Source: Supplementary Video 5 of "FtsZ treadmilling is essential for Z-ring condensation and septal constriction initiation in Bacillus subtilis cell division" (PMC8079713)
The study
The authors ask what the movement of FtsZ filaments does at each stage of division. FtsZ is a tubulin-like protein whose short filaments form the Z-ring at mid-cell and can move by treadmilling (growing at one end, shrinking at the other). They sort Z-rings into nascent, mature and constricting stages.

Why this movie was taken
It is one of a set filming untreated Z-rings at different stages, here mature/early constricting. Live cells of strain SH130 (FtsZ-GFP from the native locus, no flagellar motility) stand upright in agarose microholes (VerCINI), so each ring is seen face-on. Grey level is FtsZ-GFP fluorescence; brighter means more FtsZ. Four panels side by side show what appear to be four separate rings. Ring-HiLO illumination, continuous 1 s exposures, printed clock 0 to 119 s, played at 15 frames per second. The bar is unlabelled, probably 1 µm as in the companion movies.

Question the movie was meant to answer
How is FtsZ distributed around the ring at this stage, and do its filaments move or stay in place over two minutes?

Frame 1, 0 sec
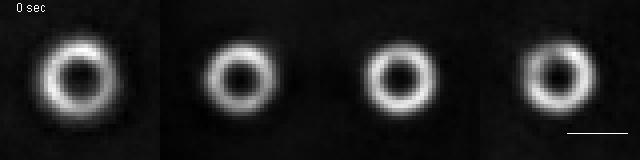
Each cell is preparing to split in two, and FtsZ has already built a closed band beneath the membrane at the division site. FtsZ binds GTP and polymerises into short filaments, which FtsA and SepF tether to the membrane. GTP hydrolysis lets the filaments shed subunits at one end while gaining them at the other, so a filament can travel around the cell although each subunit stays put until it leaves. The ring also recruits the enzymes that build the septal wall.

All four rings are continuous, with little FtsZ-GFP signal in the cytoplasm they enclose, as expected of condensed mature rings rather than sparse nascent ones. If the bar is 1 µm, the first ring (called the enlarged ring here) spans about 0.94 µm and the others about 0.85 µm. Unconstricted *B. subtilis* Z-rings are typically about 0.9 µm across [PMC3439403], so any constriction is slight.

FtsZ is not evenly spread, however. The enlarged ring has a dense arc over much of its circumference and a dimmer stretch of about a quarter, while the third ring is more uniform. The dim arc probably holds fewer filaments, though a slight tilt of the cell could contribute. Many overlapping filaments blur together at this resolution, and one frame cannot show motion. The test is whether these dense and sparse arcs travel, exchange or stay fixed.

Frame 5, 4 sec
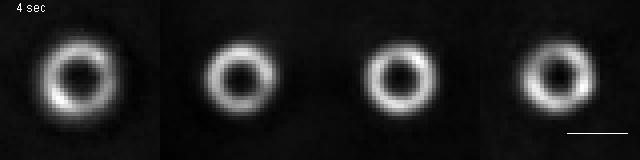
FtsZ groups move along the membrane in opposite directions around the cell within seconds, while ring size does not change measurably. In the enlarged ring, one dense patch shifts by roughly a fifteenth of the circumference, or about 0.2 µm if the bar is 1 µm, mostly in the first two seconds. That averages near 50 nm per second. The patch is probably a group of filaments gaining subunits ahead and losing them behind, though local assembly and loss could look alike over so short a time.

A second dense arc in this ring fades, but its remaining peak shifts about as far the other way, toward the sparse stretch. Rigid rotation of the cell cannot move two patches in opposite directions, so these are separate filament groups.

The brightest region of the second ring slides about a twentieth of the circumference, near 30 nm per second, and a new patch appears beside its sparse arc. The third ring gains a brighter patch. The fourth resolves into two dense patches, and one of them advances about a fifteenth of the circumference toward the sparse arc. A fixed tilt cannot explain such changes, although it may still contribute to dim arcs.

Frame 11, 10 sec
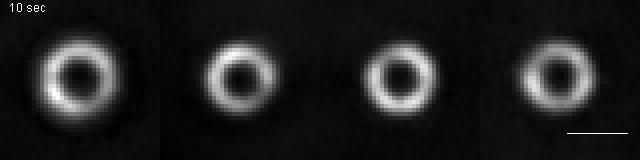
FtsZ filaments keep redistributing inside rings whose size does not change, and the second ring now shows sustained travel. Its brightest region slides on the same way as in the first seconds, by roughly a fifteenth of the circumference in six seconds, about 30 nm per second if the bar is 1 µm. The membrane behind it thins as its front fills, as treadmilling predicts, while the sparse arc elsewhere in this ring deepens in place.

In the enlarged ring, the patch that had been travelling stops, slips back slightly and dims. The group on the other side keeps spreading into the sparse stretch. The near edge of that stretch fills while its far edge thins, so the sparsest point itself shifts by about a sixth of the circumference and becomes deeper. A sparse arc is therefore not a fixed feature of the membrane.

In the fourth ring, the patch on one flank fades almost where it stands, so local disassembly probably outruns assembly there. The opposite patch creeps on by only about a thirtieth of the circumference and then stops. The third ring's patch spreads and dims. Photobleaching may contribute to the fading, but it cannot explain such uneven local changes.

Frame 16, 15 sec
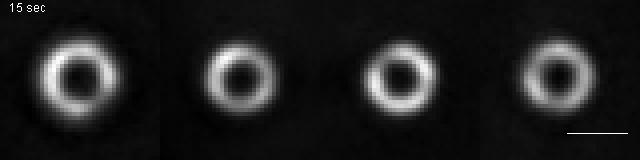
FtsZ groups travel in several rings at once, and in the enlarged ring one is entering the sparse arc. The group that had been spreading into the sparse stretch condenses into a patch and advances by roughly a sixteenth of the circumference in five seconds, about 35–40 nm per second if the bar is 1 µm. Its rear thins as its front fills, so treadmilling fits, though uneven assembly could mimic it. Elsewhere in this ring, the brightest patch on one flank fades abruptly near 13–14 seconds while a neighbouring patch brightens with little travel, which looks more like local loss and assembly. The sparse arc deepens further between them.

The second ring's bright region keeps sliding in the direction it has held since the start, another twentieth of the circumference at about 25 nm per second. It has now covered about a sixth of the ring. FtsZ leaves the flank behind it, and a small patch condenses in the former sparse arc.

In the fourth ring, the flank patch that had been advancing turns back and dims. If it is a single group, oppositely oriented filaments must now dominate it. The third ring becomes patchier. Ring sizes do not measurably change, so this is redistribution without detectable constriction.

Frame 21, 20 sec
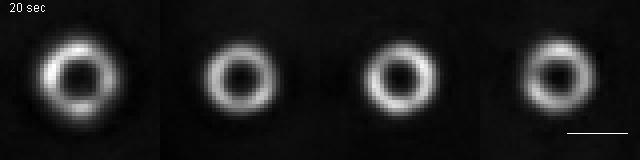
FtsZ groups continue long directional runs during this interval, dimming as they go. The second ring's bright region slides roughly another tenth of the circumference, then loses its peak by about 18–20 seconds, leaving the ring more even. Since the movie began it has covered about a quarter of the ring, 0.7 µm in 20 seconds or near 30 nm per second if the bar is 1 µm. A single FtsZ subunit stays at the *B. subtilis* septum for only about 8 seconds [PMC10994842], so the group must have renewed its subunits while moving, as treadmilling filaments do.

In the enlarged ring, the patch entering the sparse arc advances a little further and fades. Across that arc, another patch shifts toward it from the other side, dims until about 17–18 seconds and then partly recovers. Oppositely oriented filaments approaching the same arc would explain both. A further patch condenses in the last two seconds, while the densest one persists nearby and the stretch behind it thins.

The fourth ring's flank patch moves back the way it came, at about 20 nm per second, while a new patch condenses on another arc in place. The third changes little. No constriction is detectable.

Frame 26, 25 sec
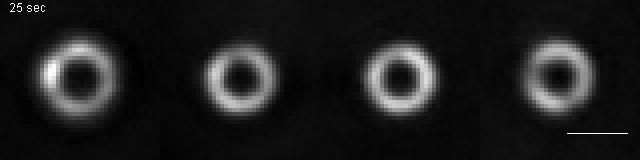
FtsZ in the enlarged ring is thinning from most of its dense patches while one stays put, so neighbouring filament groups have very different lifetimes. The patch opposite the one that condensed late in the last interval fades first, mostly within two to three seconds, and only a faint trace of it may edge toward the densest patch. The weaker patch across the ring from the densest one blends into its surroundings. The late-condensing patch itself dims from about 23 seconds, but the densest patch hardly moves or weakens. The fading patches are probably losing filaments locally, with subunits returning to the cytoplasm. The persistent patch need not be static: balanced subunit gain and loss, or filaments treadmilling through it in opposite directions, could hold it in place.

The fourth ring shows the clearest travel. Its flank group keeps moving back along the membrane, by about a fifteenth of the circumference at roughly 35 nm per second if the bar is 1 µm, and the membrane behind it thins. The recently formed patch disperses.

The second ring becomes uneven again: its long-travelling region slows almost to a stop as a new patch forms ahead of it and an arc behind it thins. The third grows more even. Ring sizes show no measurable change.

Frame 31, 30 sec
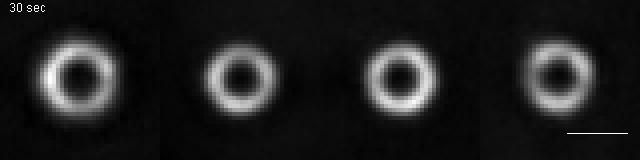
FtsZ disperses from one dense patch in the enlarged ring while its long-lived neighbour starts to travel. The patch that condensed around 20 seconds loses its peak by about 27 seconds, and two weaker patches then flank its former site. One appears too far away to have simply drifted there and then creeps on by about a fortieth of the circumference. The other lies on the side facing the long-lived dense patch. Oppositely oriented treadmilling filaments separating could contribute, but local loss with fresh assembly on either side fits at least as well.

The long-lived patch dims, lengthens and moves away from the dispersing site by roughly a twenty-fifth of the circumference, about 25 nm per second if the bar is 1 µm, so its persistence was not a permanent anchor. FtsZ also builds up ahead of it.

In the fourth ring, the flank group keeps moving the same way as before, and a new patch gathers elsewhere. In the second, the recently enriched patch is not lost but slides along its flank at about 25 nm per second, while weaker FtsZ on another arc shifts the opposite way. The third ring's densest region moves to an adjoining arc. No constriction is detectable.

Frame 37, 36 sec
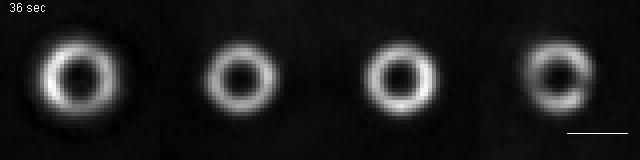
FtsZ clears locally from the fourth ring, opening a second sparse arc roughly across from the existing one and leaving two dense arcs. The thinning starts beside the patch that had built up by 30 seconds and becomes clear by 33–34 seconds. That patch first condenses, peaks near 32–33 seconds, then weakens and edges away from the gap. Filaments in the gap have probably disassembled faster than new ones arrived, but sparse filaments may still bridge it. Bleaching or tilt would not explain such a quick, local loss.

The opposite dense arc meanwhile advances its peak toward the gap by roughly a tenth of the circumference, about 45 nm per second if the bar is 1 µm, as its far end thins. It continues a run that began near 12 seconds and has covered more than a quarter of the ring at an average near 30 nm per second. So sustained a direction makes treadmilling the likeliest explanation.

In the enlarged ring, the long-lived patch keeps moving at about 20 nm per second while a second dense patch gathers behind it, and the small patch across the ring fades. The second and third rings change modestly. No constriction is detectable, so even a mature ring can thin sharply in one place without visibly collapsing.

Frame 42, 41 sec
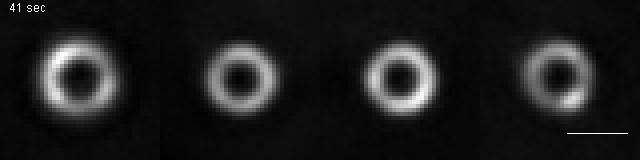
FtsZ concentrates into one compact patch in the fourth ring, mainly because its travelling dense arc shortens from the end away from the recent gap. That arc's far end thins within two to three seconds, while the end beside the gap brightens, peaks near 38–40 seconds and then holds almost in place. Loss at the trailing end fits treadmilling, but the leading end no longer advances, so the long run has stalled and filaments may be piling up there; local assembly could also produce the peak. The other arc dims beside the gap and its peak shifts away from it by about a twentieth of the circumference, roughly 25 nm per second if the bar is 1 µm. The gap partly refills, so that thinning was reversible.

In the enlarged ring, the two dense groups draw apart. The older one keeps travelling at about 25 nm per second and dims, while the one behind it brightens where it formed, and the stretch between them thins. A weaker patch persists across the ring.

The third ring's density shifts to an adjoining arc and its opposite flank gains FtsZ; the second stays nearly even. No constriction is detectable.

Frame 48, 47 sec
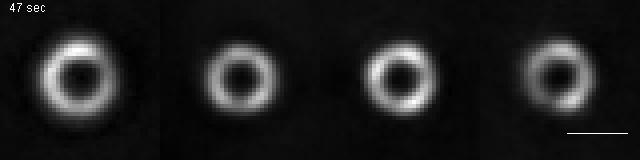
FtsZ travels along the membrane in the enlarged ring, now with the opposite direction dominating. Of its two dense groups, the stronger first lengthens, then moves its maximum away from the weaker by roughly a tenth of the circumference in six seconds, about 45 nm per second if the bar is 1 µm. Its trailing side dims as its front brightens, fitting a group of treadmilling filaments, though sequential local assembly and loss remain possible. A weaker shoulder stays behind on the flank, so some filaments probably remain there or run the other way. The weaker group, which had been running the other way, fades. The patch across the ring disperses while shifting slightly, and the sparse stretch between them fills.

The third ring's dense arc parts: one piece travels along the membrane at about 25 nm per second, another appears on the far side of a widening thin arc and edges the opposite way, and a third patch strengthens across the ring. Oppositely oriented filaments leaving the same arc would explain this.

The fourth ring's compact patch persists in place with little loss, so the pile-up is stable over this interval, and FtsZ gathers on a second arc. The second ring condenses a patch on one flank. No constriction is detectable.

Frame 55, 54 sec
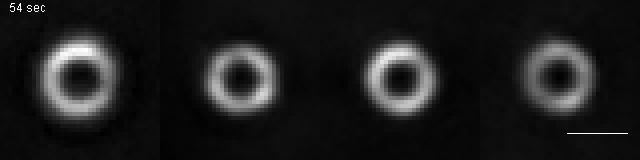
FtsZ stops advancing in the enlarged ring and instead becomes denser behind the patch that had been travelling. That patch holds nearly the same place for the whole interval, while the flank shoulder it left behind thins over the first few seconds and density builds between the two, joining the patch as one longer arc by 53–54 seconds. The shoulder's filaments probably followed in the same direction and caught up, which makes the suggestion that they ran the other way less likely; disassembly on the flank with assembly nearer the patch would look similar.

In the third ring, two patches approach each other and merge into one arc. One moves about an eighth of the circumference at roughly 45 nm per second if the bar is 1 µm, and the other comes more slowly from the opposite side, so filaments running both ways can collect where they meet. The remaining patch edges on by about a thirtieth and weakens.

The second ring's compact patch strengthens in place. In the fourth ring, both dense patches fade by about a fifth but remain visible; the compact one, stalled since about 38 seconds, still has not moved. Its sparse arc stands out less. No constriction is detectable.

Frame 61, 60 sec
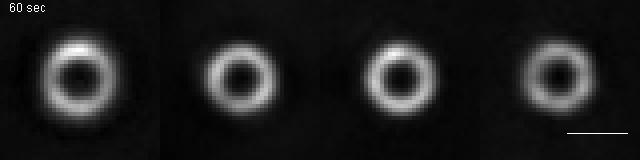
FtsZ condenses into one compact patch in the enlarged ring as the long arc formed behind the earlier travelling patch shortens from its rear. Density at that trailing end first rises, making a distinct second peak by about 55–57 seconds. The two peaks then merge, and the rear thins quickly by 59–60 seconds while the front stays near its old position. This fits trailing filaments treadmilling toward a stalled front group, supporting the earlier catch-up interpretation, but rear disassembly with assembly between the peaks could look the same. A similar rear-first shortening occurred in the fourth ring near 38 seconds.

The third ring's dense arc likewise shrinks to a short patch at one end, as the adjoining flank thins. The second ring's compact patch strengthens until about 57 seconds, then disperses nearly in place while FtsZ builds up on the opposite flank. The fourth ring loses its remaining patch and changes little otherwise. No constriction is detectable.

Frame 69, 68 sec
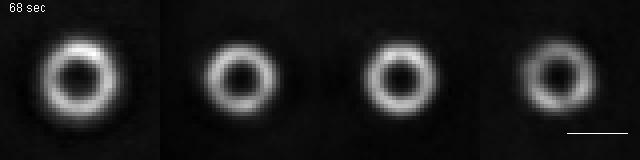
FtsZ starts moving again in the enlarged ring, after its compact patch holds almost still until about 65 seconds. The patch then lengthens on one side, and by 68 seconds its peak lies roughly a twelfth of the circumference further along. That implies about 70 nm per second if the bar is 1 µm, faster than the earlier shifts. Treadmilling filaments may be leaving the patch, but new assembly ahead probably adds to the jump. FtsZ also builds up on the thin flank ahead, starting near 63 seconds, before the peak moves. That filling must therefore come from local nucleation or other filaments, not simply from the patch's arrival.

The second ring sends out a weak group from the site of its dispersed patch, which begins to edge along the membrane. In the third ring, the short patch weakens only slightly and stays in place, while a second patch grows on an adjoining arc, so FtsZ is added there without a matching loss next door. The fourth thins over a broad arc while two patches condense across from it, so its recent evenness was temporary. No constriction is detectable.

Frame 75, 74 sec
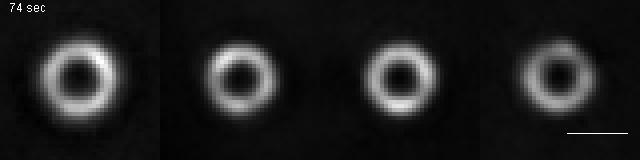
FtsZ groups in the enlarged ring run toward each other and meet. The dense patch keeps advancing, its peak moving roughly a seventeenth of the circumference in six seconds, about 30 nm per second if the bar is 1 µm, with its trailing side thinning steadily and its front brightening. On the flank ahead, FtsZ builds its own peak by about 71 seconds, and this peak shifts the opposite way, toward the patch, at about 35–40 nm per second. By 74 seconds it has weakened into a shoulder of the advancing patch. Oppositely oriented treadmilling filaments running into one another would explain this, though disassembly on the flank with assembly nearer the patch could look similar.

The second ring's weak group keeps moving, by about a seventeenth of the circumference at roughly 25 nm per second, and a second group appears behind it. A separate patch condenses on another flank after 71 seconds.

The third ring loses density from one arc as a patch grows directly opposite from about 70 seconds. Filaments cannot have crossed that distance so fast, so local assembly or accumulation is likelier. The fourth loses its two patches, and a small one appears beside its sparse arc. No constriction is detectable.

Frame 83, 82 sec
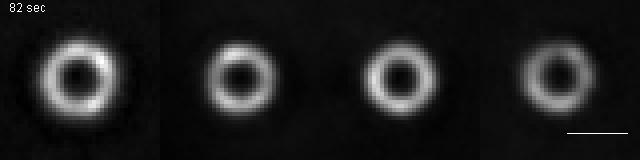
FtsZ in the enlarged ring thins on one flank while density holds on either side of it. The dense patch has stalled and loses the shoulder ahead of it by about 78–79 seconds, so that flank probably disassembled rather than being crossed. On the far side of the flank, a broad arc becomes a compact patch because its rear thins; its end nearest the flank does not advance, so this is shortening rather than travel. Another patch appears behind the stalled one in the last two seconds, too far for the stalled patch to have simply drifted there.

The second ring shows the clearest travel. Two groups now follow one another the same way around the cell, at about 20 and 30 nm per second if the bar is 1 µm, separated by a thinner stretch. Its flank patch advances more slowly in the same direction, by about a twentieth of the circumference. Several neighbouring filament groups sharing a direction fit treadmilling well.

In the third ring, the recently grown patch fades and an adjoining flank gains FtsZ late. In the fourth, the small patch beside the sparse arc shifts away from it into the dense arc, while a group from the other side moves to meet it. No constriction is detectable.

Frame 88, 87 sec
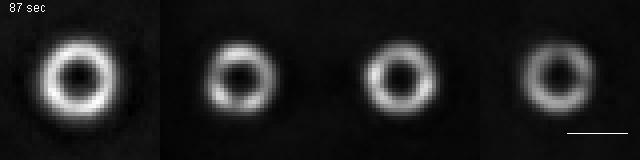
FtsZ in the enlarged ring shifts its balance away from the two patches facing the thinned flank, making the band more even. The brighter patch loses its peak by 84–85 seconds with little forward travel, while the other persists longer, edges slightly toward the flank and dims. They do not meet, so both groups probably shed filaments first. The patch that had appeared behind the stalled one moves away by roughly a twentieth of the circumference, mostly in the last two seconds; the flank beyond it condenses its own patch by 87 seconds, so local assembly probably contributes. The whole ring also brightens by about a fifth, but its surroundings brighten with it, so this cannot be read simply as more FtsZ in the ring.

The second ring's two groups keep travelling one behind the other at about 30 and 20 nm per second if the bar is 1 µm, and both sharpen. The gap between them moves with them, while a deep thin arc persists ahead of the leader.

The third ring strengthens its flank patch and a nearly opposite arc, leaving two dense regions. The fourth opens a sparse notch on another flank. No constriction is detectable.

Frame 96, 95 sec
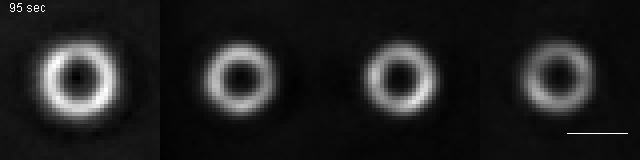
FtsZ in the enlarged ring parts again into two groups on either side of a thinning arc. One patch already present at 87 seconds edges away from this arc by roughly a sixteenth of the circumference, about 20 nm per second if the bar is 1 µm. A second condenses across the arc by 90 seconds, peaks at 91–92, then spreads along the opposite flank as its peak fades. The arc between them keeps thinning, so oppositely oriented treadmilling filaments may be leaving it. The second patch's quick rise also suggests local assembly. A third patch, further along that flank, persists as density builds toward it. A fourth fades while drifting the same way as the first.

The second ring's two groups continue their run at about 20–25 nm per second. Together with the gap between them they have held this direction for over 20 seconds, and the leader now enters the thin arc ahead, so the ring becomes more even.

The third ring's dense arc lengthens at one end while its peak hardly advances, and its opposite patch dims. The fourth partly refills its recent notch and gains FtsZ across from it, but a sparse arc remains on the same side as before. No constriction is detectable.

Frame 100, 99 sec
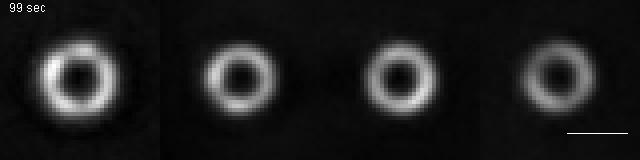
FtsZ repopulates the thinning arc in the enlarged ring, so the two-way parting did not leave a lasting gap. A patch begins to form there around 97 seconds and is compact by 99, while the adjoining shoulder on the flank side thins. Filaments may have treadmilled back from that shoulder, or new ones may have nucleated in the cleared arc. The patch on the arc's other side keeps moving away by roughly a twenty-fifth of the circumference, mostly in the first two seconds, or about 20 nm per second overall if the bar is 1 µm. Its rear thins, as treadmilling predicts, although uneven turnover could mimic this. The long-persistent patch on the opposite flank fades with little travel, probably through net filament loss.

The second ring's leading group brightens as it crosses the arc that had been thin, and the weaker one follows it, still in the direction held since before 70 seconds. The third keeps its dense arc while the opposite patch disappears and that flank thins, so its FtsZ becomes one-sided. The fourth ring's dense patch fades, but a sparse arc remains. No constriction is detectable.

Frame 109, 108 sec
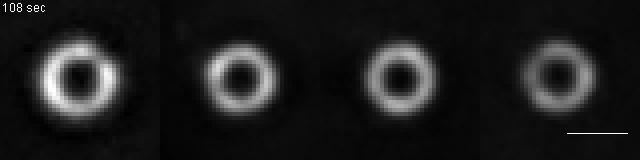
FtsZ in the second ring is finishing the longest run so far. Its leading group sharpens until about 104 seconds, slows, and by 108 seconds has covered about two-fifths of the circumference since 62 seconds: 1.1 µm at an average near 24 nm per second if the bar is 1 µm. A subunit stays at the *B. subtilis* septum only about 8 seconds [PMC10994842], so the moving group must have exchanged its subunits several times. Treadmilling explains this well. The weaker follower fades as it advances.

In the enlarged ring, the patch moving away from the refilled arc covers roughly a tenth of the circumference in nine seconds, about 35 nm per second, mostly after 104 seconds, as its rear thins and its front fills. It has kept this direction since about 82 seconds. On the opposite flank, FtsZ condenses by 102 seconds as a neighbouring patch disappears. That shift, over an eighth of the circumference in about two seconds, is too fast for treadmilling at the usual speeds, so local assembly is likelier. The patch in the refilled arc fades, then partly recovers beside a deepening notch.

The third ring evens out. The fourth keeps a sparse arc. No constriction is detectable.

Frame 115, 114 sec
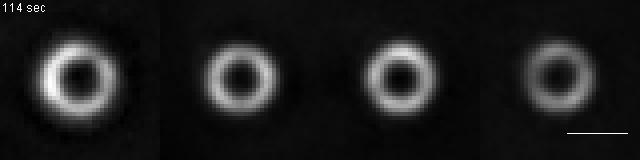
FtsZ in the enlarged ring leaves one side of the notch by two different routes. The patch in the refilled arc had been recovering in place, but it now moves away from the notch toward the dense flank. It covers roughly a fifteenth of the circumference, about 30 nm per second if the bar is 1 µm, mostly in the first three to four seconds. Its rear thins as its front brightens, so treadmilling fits, though sequential loss and assembly could mimic it. Across the notch, the other patch fades steadily almost where it stands, probably by net filament loss. The notch becomes less distinct mainly because its neighbours weaken. The dense flank persists, which argues against bleaching as the main cause.

The second ring's sharpened patch disperses within about three seconds. The third reverses its evening-out, building density in two nearly opposite arcs; one is strongest by 112–114 seconds. The fourth dims on one flank but keeps its sparse arc. No constriction is detectable.

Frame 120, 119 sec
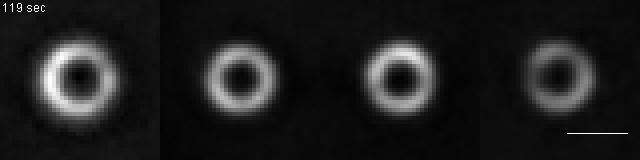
FtsZ is still rearranging as the movie ends. In the enlarged ring, the patch that left the notch keeps moving toward the dense flank by roughly a twenty-fifth of the circumference, about 20 nm per second if the bar is 1 µm. Its rear thins and its front sharpens, as treadmilling predicts, although uneven turnover could mimic it. The dense flank softens slightly and spreads away from this patch. Across the notch, the faded patch gives way to a compact one slightly further along by 118–119 seconds, probably through local assembly.

The second ring evens out. The third keeps its strongest arc, while the fourth thins further in its sparse arc.

Over two minutes, all four rings keep their diameter within about 5 nm, so none constricts detectably, while FtsZ never settles into a fixed pattern. Every ring carries at least one group that travels for 15 seconds or more, in either direction around the cell and mostly at 20–45 nm per second. Mature rings are therefore dynamic: filaments most likely treadmill within the condensed band, although overlap and local turnover hide many individual runs. This movie cannot show whether that motion drives wall synthesis.

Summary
FtsZ polymerises with GTP into short filaments tethered beneath the membrane, where the Z-ring marks the division site and recruits wall-building enzymes. Hydrolysis lets filaments treadmill. All four rings are closed bands from 0 to 119 s, with little FtsZ inside. If the bar is 1 µm they are 0.94 µm (the first, "enlarged", ring) or about 0.85 µm across, and none changes by more than about 5 nm. Late rings in a companion movie (Video 6) shrink by 20–50 nm in the same time.

Within these bands, FtsZ is constantly redistributed, and every ring carries groups that travel. The second ring has the longest runs: a quarter of the ring at 0–20 s, and two-fifths (1.1 µm) at 62–108 s at about 24 nm per second, with a second group following the same way. In the fourth, a group runs about 0.8 µm between 12 and 38 s at about 30 nm per second, then stalls as a compact patch until about 56 s. In the first, groups run at 26–44, 41–47, 65–74 and 82–110 s; in the third, at 37–54 s. Runs go both ways around the cell. Other patches appear or vanish nearly in place, and a gap in the fourth ring opens by 33–34 s and partly refills by 41 s.

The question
Largely answered. FtsZ forms a continuous but uneven band, and its dense and sparse arcs change within seconds. Even the fourth ring's sparse arc sweeps along the membrane and nearly disappears near 60 s.

FtsZ groups move. Patches advance at about 20–45 nm per second with thinning rears, for up to 46 s, and opposite runs within one ring exclude rotation of the cell. A subunit stays at the septum only about 8 s [PMC10994842], so the moving groups renew themselves, as treadmilling requires. In a companion movie (Video 7), PC190723, which arrests treadmilling [PMC10994842], freezes the patches in place, so the shifting seen before the drug is not noise. Single filaments cannot be resolved, so sequential assembly and loss cannot be excluded for short or faint shifts. Four rings cannot give the fraction of filaments moving.

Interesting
First, groups stall, meet or are joined from behind (the fourth ring at 38–56 s; the first at 47–60 s and 68–74 s). Opposing filaments may block one another, or tethers or synthesis complexes may hold them. Confidence is moderate for stalling, low for cause. In *B. subtilis* the synthase PBP2B moves at about 13 nm per second, asynchronously with FtsZ [PMC10994842], so a simple shared carriage is unlikely. Two-colour imaging of FtsZ with FtsA or PBP2B could test this.

Second, the fourth ring opens a gap without visibly collapsing, then refills it. Sparse bridging filaments may hold the band together, or bundling by proteins such as ZapA or SepF may make it tolerant. Confidence is moderate for the thinning, low for the mechanism. Super-resolution imaging and bundling mutants would help.

Third, the fourth ring fades to little more than half its initial brightness and the third by about a sixth, while the first does not fade and even brightens near 83–95 s together with its surroundings. This could mean net FtsZ loss in some rings, but bleaching, focus and illumination are plausible. Confidence is low. Longer imaging with a membrane reference and total-cell fluorescence could separate these.

